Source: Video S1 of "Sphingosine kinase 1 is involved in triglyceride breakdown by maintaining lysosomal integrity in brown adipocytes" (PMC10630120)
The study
The authors study sphingosine kinase 1 (SphK1), an enzyme that makes sphingosine 1-phosphate, in mouse brown fat, and test what it does in lysosomes and fat storage.

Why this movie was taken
It belongs to a set of three (Videos S1-S3) of living primary mouse brown adipocytes, differentiated in culture: untreated control, the SphK1 inhibitor PF-543 (10 µM, 3 h) or 4-DP (100 µM, 3 h), an inhibitor of the enzyme that breaks down sphingosine 1-phosphate. The caption does not name the condition; being first, this is probably the untreated control, but that is unsure. Red should be LAMP1-mCherry (late endosomes/lysosomes, only in transfected cells) and green BODIPY 493/503 (lipid droplets); the frames carry no colour labels. Single-panel spinning-disk confocal time-lapse at 37°C. The methods give 10 s intervals; the printed clock runs from 0:00 to 5:00 (probably min:s) over 91 frames, which does not match exactly. Scale bar 20 µm.

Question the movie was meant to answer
How do the lysosomes look and move over time in these cells under this condition?

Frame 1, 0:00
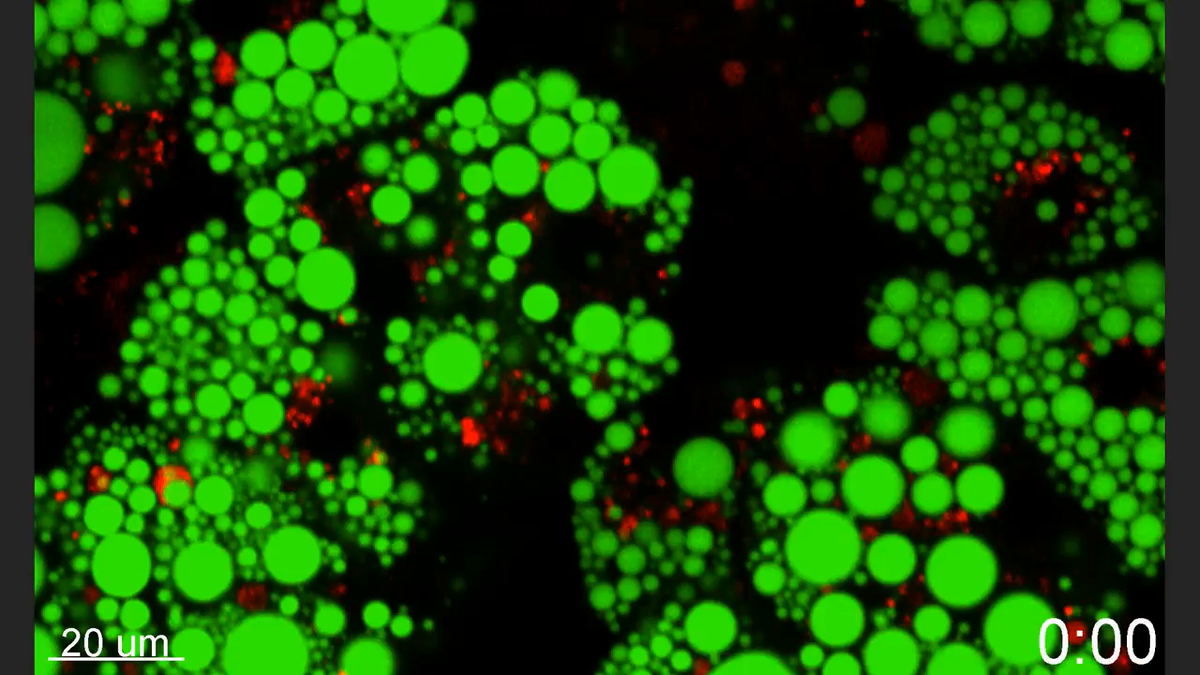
These brown adipocytes store triglyceride in many separate droplets, which gives lipases a large surface when the cell needs fatty acids for heat. BODIPY marks that neutral lipid, in droplets from about 1 to over 10 µm wide packed through most of each cell. LAMP1-mCherry marks the membranes of late endosomes and lysosomes, the acidic compartments that digest delivered cargo, including lipid brought in by autophagy. In other cells they travel on microtubules and fuse and divide. SphK1 makes sphingosine 1-phosphate from sphingosine, a product of lysosomal sphingolipid breakdown, so changing this pathway could alter lysosome size, movement or lipid handling. The movie tests that over minutes, probably here in untreated cells.

At the start, most lysosomes are small, about 1–2 µm, and clustered in the cytoplasm left between droplets, several beside dark, droplet-free areas that are probably nuclei. A few LAMP1 bodies are larger, some dim and diffuse. In one cell, a body about 5 µm wide partly encloses a droplet. That could be lysosomal uptake of lipid, close contact, or simply overlap in depth; one frame cannot separate these. Nor can it show movement, so this is the baseline for judging whether lysosomes travel, stay docked or change shape.

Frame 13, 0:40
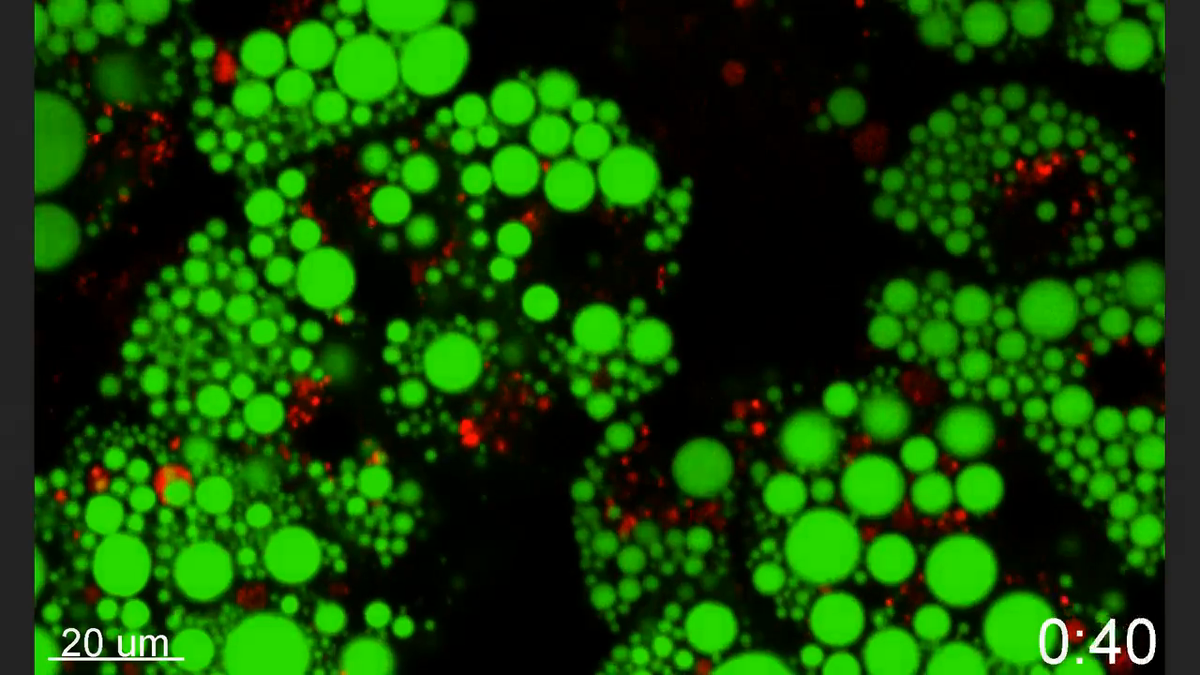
Over these 40 s, the small lysosomes mostly shuffle locally and make no clear long trips. In the perinuclear clusters and between droplets, LAMP1 spots change their arrangement by fractions of a micrometre, rarely more than 1 µm, and each cluster keeps its place. At one cell's edge a compact spot resolves within about 13 s into two dimmer spots, which lie about 2 µm apart by 0:40. A lysosome that divided, or two that had been overlapping and then separated, would both look like this. In other cells, directed lysosome runs have median speeds near 0.6 µm/s (PMC3908945), so sustained runs would have crossed much of a cell by now. Tethering, brief reversing motor steps and crowding by droplets probably confine them here.

The larger LAMP1 bodies and the lipid droplets stay nearly fixed, with no visible droplet fusion or shrinkage. The 5 µm body keeps the same droplet against or inside it, making a chance passing encounter less likely. Stable contact, slow uptake and overlap of two stationary structures all remain possible, since no engulfment is seen to progress.

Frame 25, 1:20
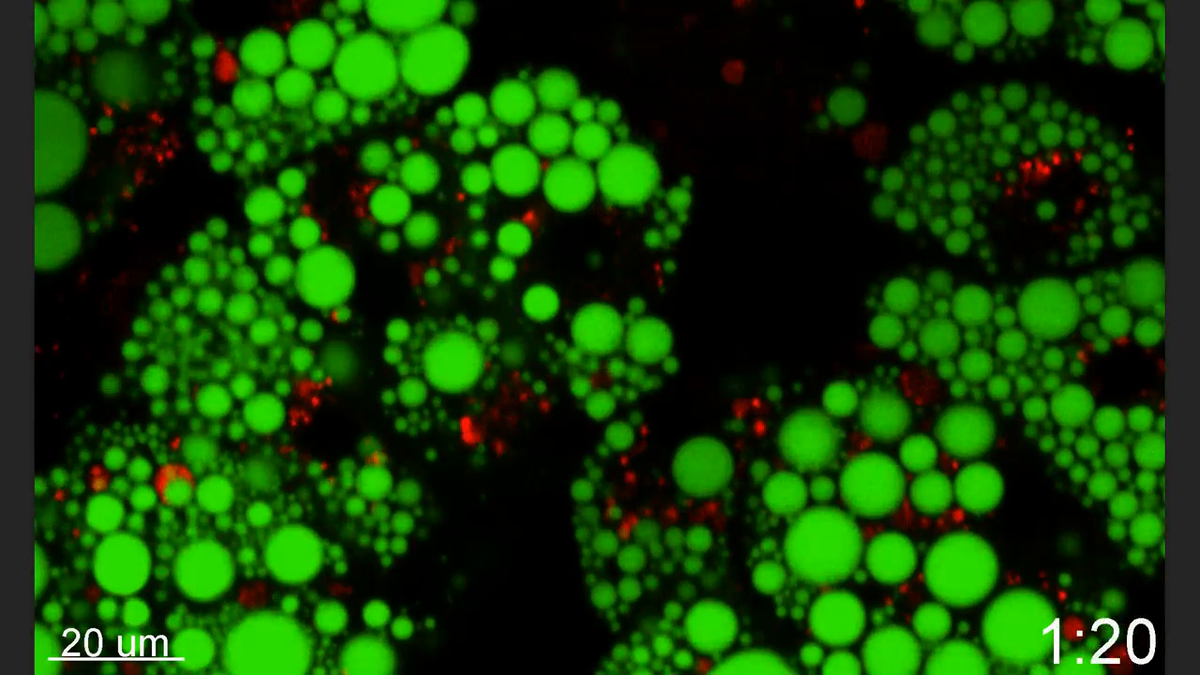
The lysosomes keep remodelling their local clusters without redistributing through the cell, so the confinement seen earlier now holds for 80 s. Beside the probable nuclei, individual LAMP1 spots change spacing and shape by up to about a micrometre while each cluster stays put, as expected if short motor-driven steps are countered by tethering and crowding. In the brightest group, two abutting lobes that were distinct at 0:40 narrow into what looks like one rod. Its overall length stays near 4.5 µm and two maxima can still be made out, so docking or overlap explains it at least as well as fusion, and no mixing of contents can be followed here. The pair at a cell edge stays two separate spots, just over 2 µm apart. At another cell's margin, a LAMP1 spot brightens and moves about 1.8 µm toward its neighbour in 13 s after 0:40, then stops short of it without merging. That is a brief directed step, though partly a move into the focal plane.

The large LAMP1 body still holds its droplet. LAMP1 borders a little over half of the droplet's outline, as before, and the droplet does not clearly shrink, so there is no sign of progressive wrapping. Elsewhere the lipid stores stay essentially unchanged, so any lipid breakdown is too slow to see over this interval.

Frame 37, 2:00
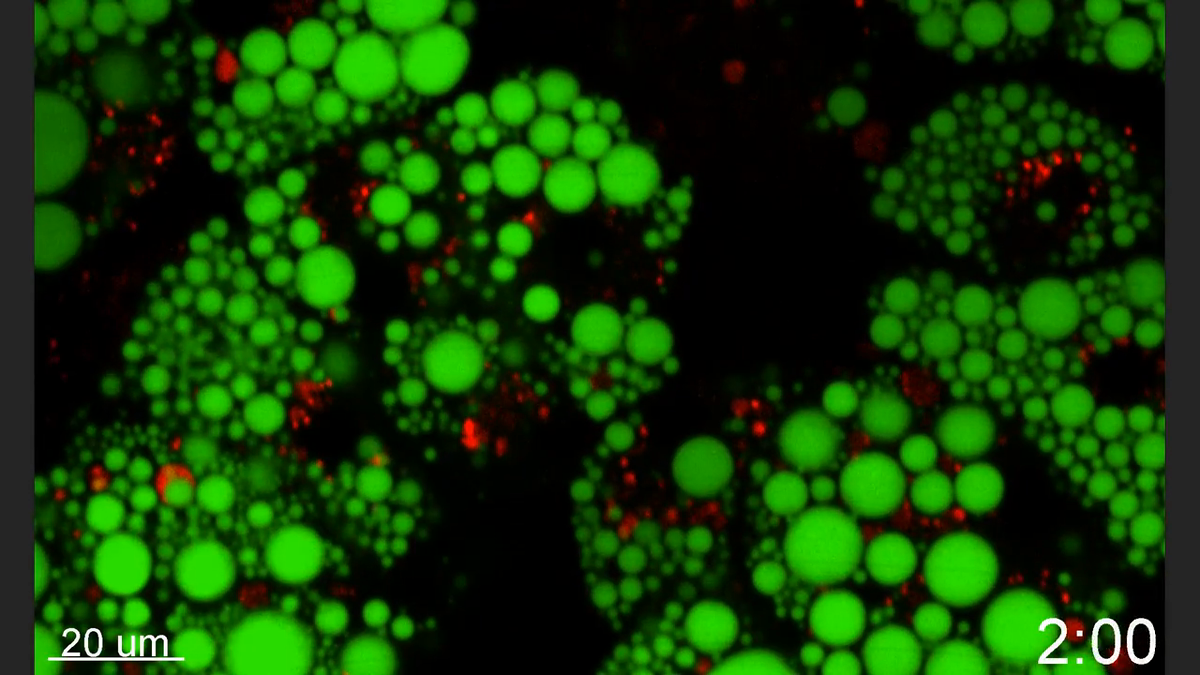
The lysosomes keep exchanging positions within their home clusters, and after two minutes no cluster has dispersed or moved to another part of its cell. The brightest group remains two abutting lobes with the same overall length, about 4.5 µm, so it has neither merged fully nor come apart. Stable docking or overlap fits this best, although brief exchange between the two bodies cannot be excluded. The pair at the cell edge also stays a pair, about 2.4 µm apart, and one of the two dims to about half, probably as it leaves the focal plane.

The largest LAMP1 shifts occur in a cell region with few droplets in focus, where single spots move by up to about 1.6 µm. Those wedged between large droplets shift by less than half a micrometre, although the typical spot moves only about 0.3 µm in both places. This fits droplet crowding as one limit on the larger excursions, but tethering to droplets or other organelles could do the same.

The large LAMP1 body still holds its droplet, and the droplet neither shrinks nor becomes more enclosed. That leaves stable contact or overlap more likely than active engulfment on this timescale.

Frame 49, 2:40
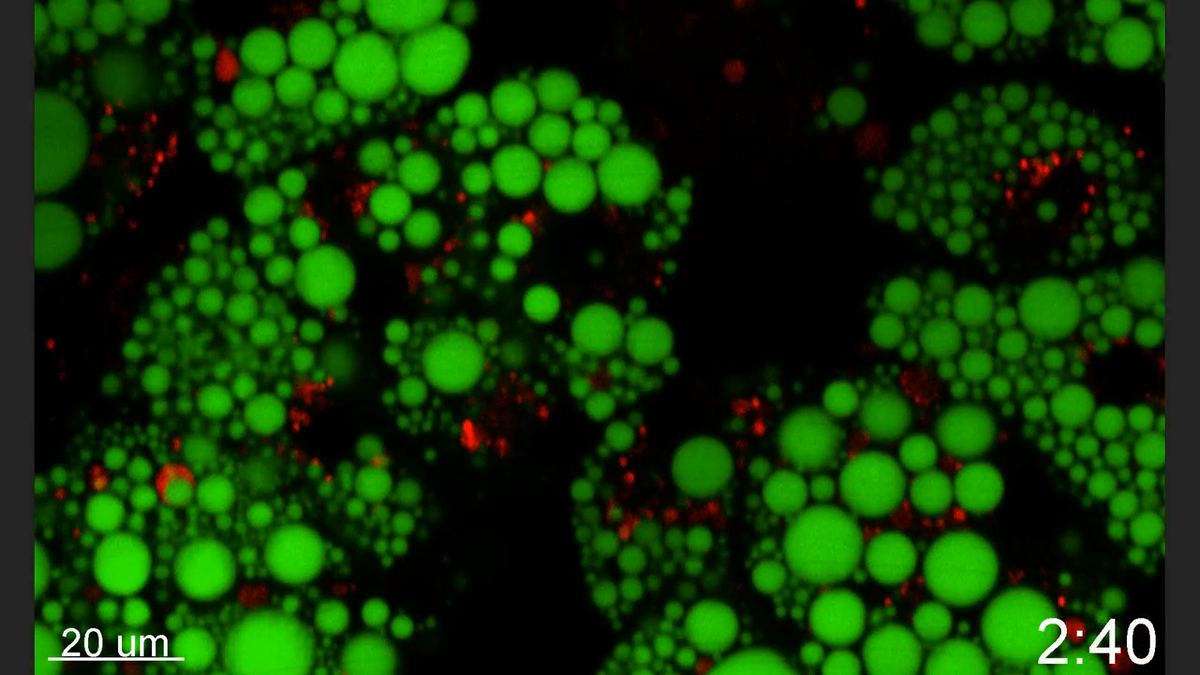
The lysosomes continue local, back-and-forth rearrangement, and after 160 s no cluster has dispersed or travelled across its cell. In the cytoplasm with few droplets in focus, LAMP1 spots now lie in a loose line several micrometres long. In the last 15 s one of them advances about 1.3 µm along that line, at roughly 0.1 µm/s by the printed clock. They may share a microtubule track, though none is labelled and a chance arrangement is possible. At another cell's margin, the spot that had approached its neighbour earlier now backs away by about 1.4 µm. Such a reversal fits opposing motors, or loose confinement, better than steady drift. The brightest group keeps its two abutting lobes and its length, so its lysosomes still appear docked or overlapping.

The large LAMP1 body and its droplet hold their relation throughout, so lipid uptake, if any, is not visible on this timescale. A smaller LAMP1 body nearby also keeps a BODIPY-positive region within its outline. That could be lipid inside a lysosome, a droplet attached to it, or overlap in depth. The surrounding lipid stores do not visibly change.

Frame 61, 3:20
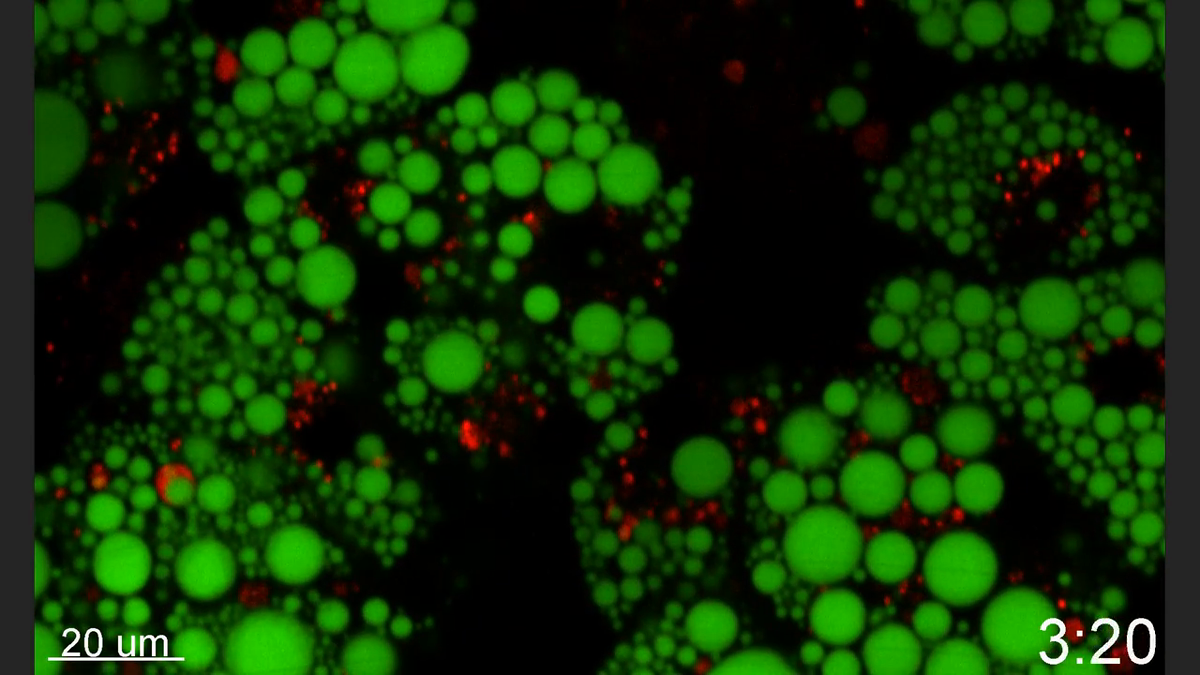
The lysosomes keep shuffling within their home clusters, and after 200 s still none has made a sustained run across its cell. In the cytoplasm with few droplets in focus, the LAMP1 spots that lay in a loose line at 2:40 are scattered again. This weakens the idea of a lasting alignment on one microtubule, though brief steps along several tracks remain possible. The brightest body keeps its length of about 4.5 µm but becomes more lobed, with a third maximum between its two ends. Several lysosomes jostling in contact would probably explain this better than one stable, fused organelle. In another cluster pressed against droplets, LAMP1 resolves into sharper, brighter spots, perhaps as lysosomes shift into the focal plane.

The large LAMP1 body still holds its droplet, with no further enclosure. BODIPY has dimmed steadily in droplets of all sizes, by about 40% since the start in the droplets bright enough to measure without clipping, while their diameters hold. That pattern points to photobleaching, not lipid breakdown.

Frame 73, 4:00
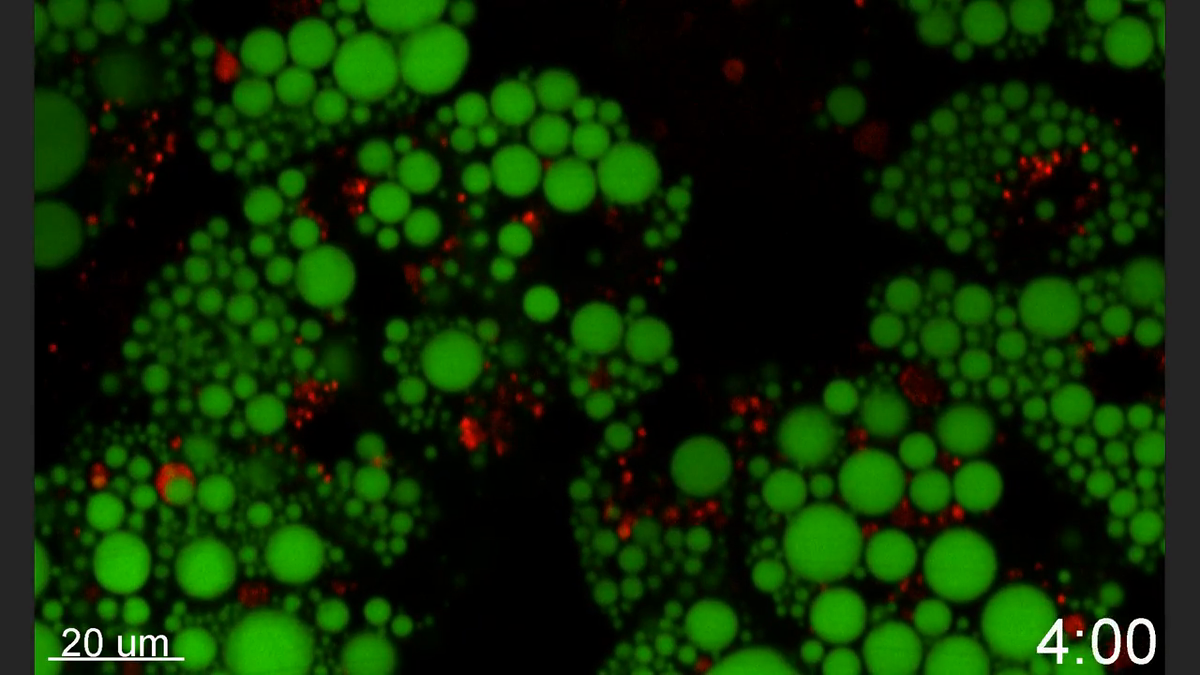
The lysosomes remain confined after four minutes: they swap neighbours and change spacing within their clusters, and none makes a clear long run. Beside one probable nucleus, a blurred LAMP1 patch gives way to separate spots. At the same cell's margin, the spot that had backed away returns by about 1.2 µm while its neighbour moves about 2 µm further along the edge and dims. The cell's droplets shift far less, so these are movements of the lysosomes themselves, probably short motor runs that also change depth. The brightest lobed body keeps its shape and place, without showing a completed fusion.

In another cell, several large droplets begin to shift together by about a quarter of a micrometre, while droplets in a cell across the field hold still, so the cell or its lipid mass is moving slightly. Two large, dim LAMP1 bodies become better defined: one, about 3 µm wide, briefly shows a rim around a darker centre, and another, next to large droplets, shows a sharper edge. A rim fits LAMP1 in the limiting membrane of a vacuole-like lysosome. A small change in depth is probably a simpler explanation than swelling, but one plane cannot exclude either.

The large body still holds its droplet without further enclosure. BODIPY dims further while droplet diameters hold, again favouring bleaching over lipolysis.

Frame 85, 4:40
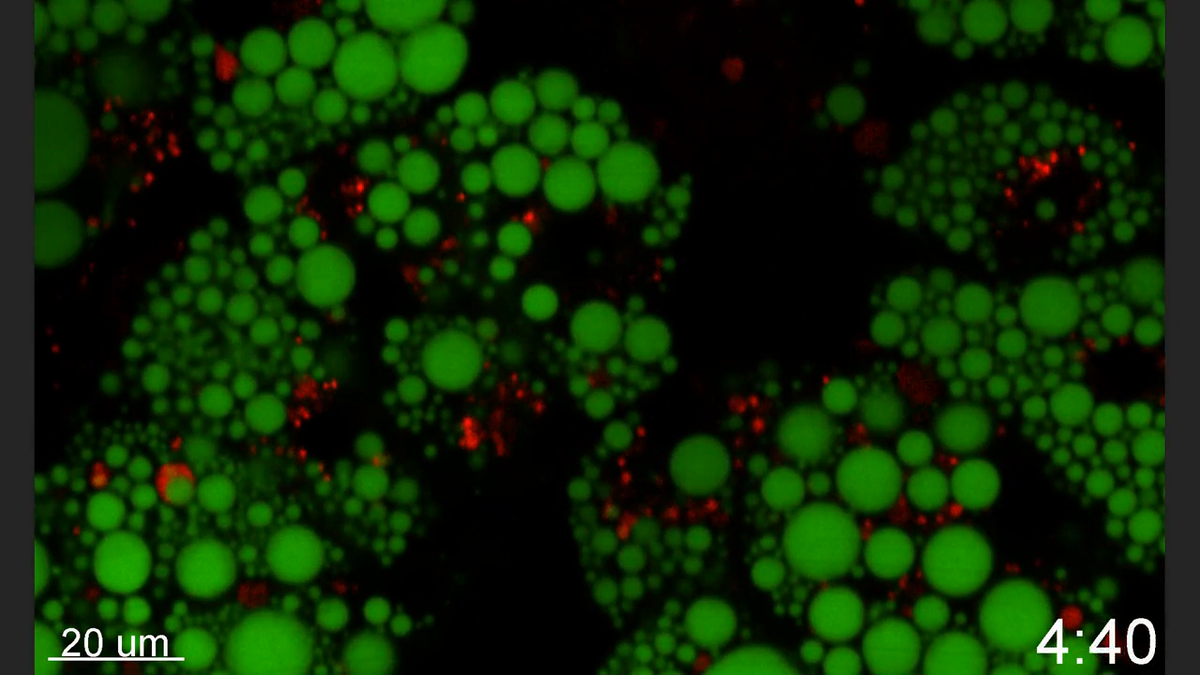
The lysosomes stay confined to their home clusters at 4:40, with only local exchange. In the cell whose large droplets had begun to shift, they and the LAMP1 spots wedged between them move together by a further 0.4 µm, while droplets in a cell across the field hold still. This suggests that packed lysosomes can be carried passively as the cell or its lipid mass moves slightly. In that cell, a LAMP1 spot appears at 4:36 beside a droplet at the margin, where none was visible 3 s earlier, and shifts about half a micrometre by 4:40. It could have moved in from another depth or travelled fast between frames. Another spot, near a large body, fades over roughly 10 s around 4:15 while shifting with its surroundings. Gradual fading nearly in place favours a change in depth over fast transport.

The roughly 3 µm LAMP1 body no longer shows a clear rim around a darker centre, and the larger body near the droplets becomes dimmer and more uniform. Both reversals weaken the case for swelling and favour shifts in depth or focus. The droplet-holding body shows no further enclosure, and droplet diameters still hold, so neither lipid uptake nor lipolysis is visible.

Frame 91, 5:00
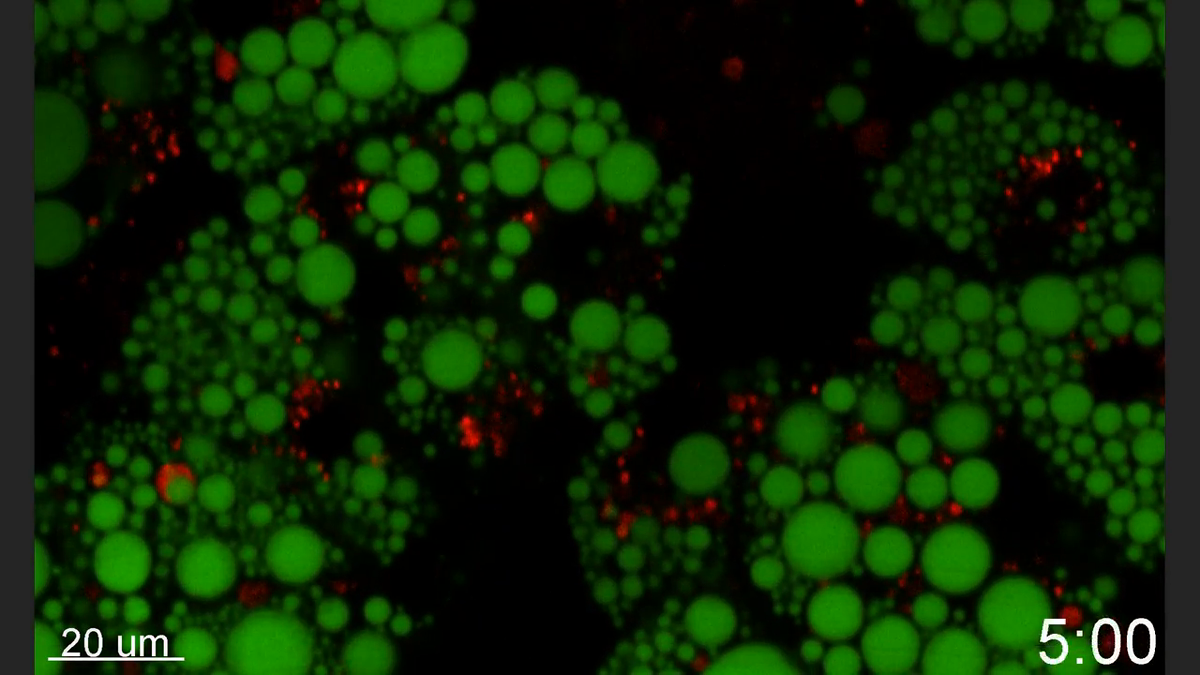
At one cell's margin, the newly appeared LAMP1 spot makes a small but traceable journey: it skirts the flank of a droplet and edges away from it, covering about 2 µm in the first 13 s after 4:40, then halts for the last few seconds. That averages roughly 0.16 µm/s by the printed clock, with its largest step near 0.3 µm/s. The neighbouring droplet moves only about 0.2 µm, and partly in the opposite direction, so the cell edge does not carry the spot along. A short motor-driven run ending in a pause is probably the best explanation, though no motor is labelled. Near the large body in the same cell, a spot appears just before 5:00 at the place where one had faded around 4:20. A return of the same lysosome into the focal plane is plausible, but its identity is unknown.

Elsewhere, lysosomes keep jostling within their home clusters, and the droplet-holding body shows no further enclosure. Over five minutes these cells therefore combine local lysosome mobility with little net redistribution and stable fat stores. Whether SphK1 activity shapes that pattern needs comparison with the other conditions.

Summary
Brown adipocytes store fat in many droplets, and their lysosomes (LAMP1-mCherry) work in the cytoplasm left between them, digesting delivered cargo that can include lipid. From 0:00 to 5:00, small lysosomes of about 1–2 µm stayed clustered beside probable nuclei and between droplets. A typical spot moved about 0.3 µm in 40 s, and no cluster dispersed. The brightest group stayed about 4.5–5 µm long with two, later three, abutting lobes, which favours docking or overlap over lasting fusion. Short motor steps countered by tethering and droplet crowding would explain this confinement, though neither motors nor tethers are labelled. A few short trips were traceable: at one cell's margin a spot approached its neighbour by about 1.8 µm after 0:40, backed away from about 2:00 and returned by 4:40, and at another margin a spot moved about 2 µm in 13 s after 4:40, then halted. Droplets kept their diameters while BODIPY fell by about half, probably through bleaching, so no lipolysis was visible. From about 3:20, one cell's large droplets and the lysosomes between them shifted together, by about 0.9 µm by 5:00.

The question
The movie answers this partly. Lysosomes range from small, bright, clustered spots to fewer bodies about 3–5 µm wide, some dim or diffuse, and 0:00 shows this range. Their movement is mostly local: 0:00, 1:20, 2:40 and 4:00 show clusters rearranging in place, while 0:40–0:53 and 4:40–4:53 show short, traceable steps. A single plane hides movement in depth, and fast runs could be missed between frames. Speeds are also uncertain, because 91 frames at 10 s would span 15 min, not 5, making movement about threefold slower. The treatment is not confirmed. Videos S2 and S3 show similar BODIPY dimming, and typical 40 s displacements of about 0.2 and 0.35 µm against 0.3 µm here, but with so few cells and no confirmed labels this does not show an effect of SphK1.

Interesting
1. A LAMP1 body about 5 µm wide holds a droplet of about 4 µm from 0:00 to 5:00. LAMP1 borders a little over half of the droplet's outline throughout and is nearly absent over the droplet itself, which looks more like close contact than complete enclosure. A smaller body instead has BODIPY signal overlapping its LAMP1. These could be stalled or slow lipophagy, or stable contact. I am confident the association lasts, but not that lipid is inside. Z-stacks, correlative electron microscopy and lysosomal lipase inhibition could test it.

2. LAMP1 spots move somewhat more in one region with few droplets in focus (about 0.4 µm in 40 s) than elsewhere (about 0.3 µm), and the largest excursions between 1:20 and 2:00 are there. Fat load may restrict lysosome transport. My confidence is low to moderate, as the overall relation with local lipid is weak, other droplet-poor clusters are no more mobile, and tethering could do the same. Tracking lysosomes in 3D across cells of differing droplet load, with and without nocodazole, would help.

3. Large, dim LAMP1 bodies coexist with small, bright spots, and one briefly shows a rim at 4:00. They could be swollen or less degradative lysosomes, or an effect of LAMP1 overexpression. My confidence in a functional difference is low, since focus also varies. Endogenous LAMP1 staining with pH and cathepsin probes would test it.

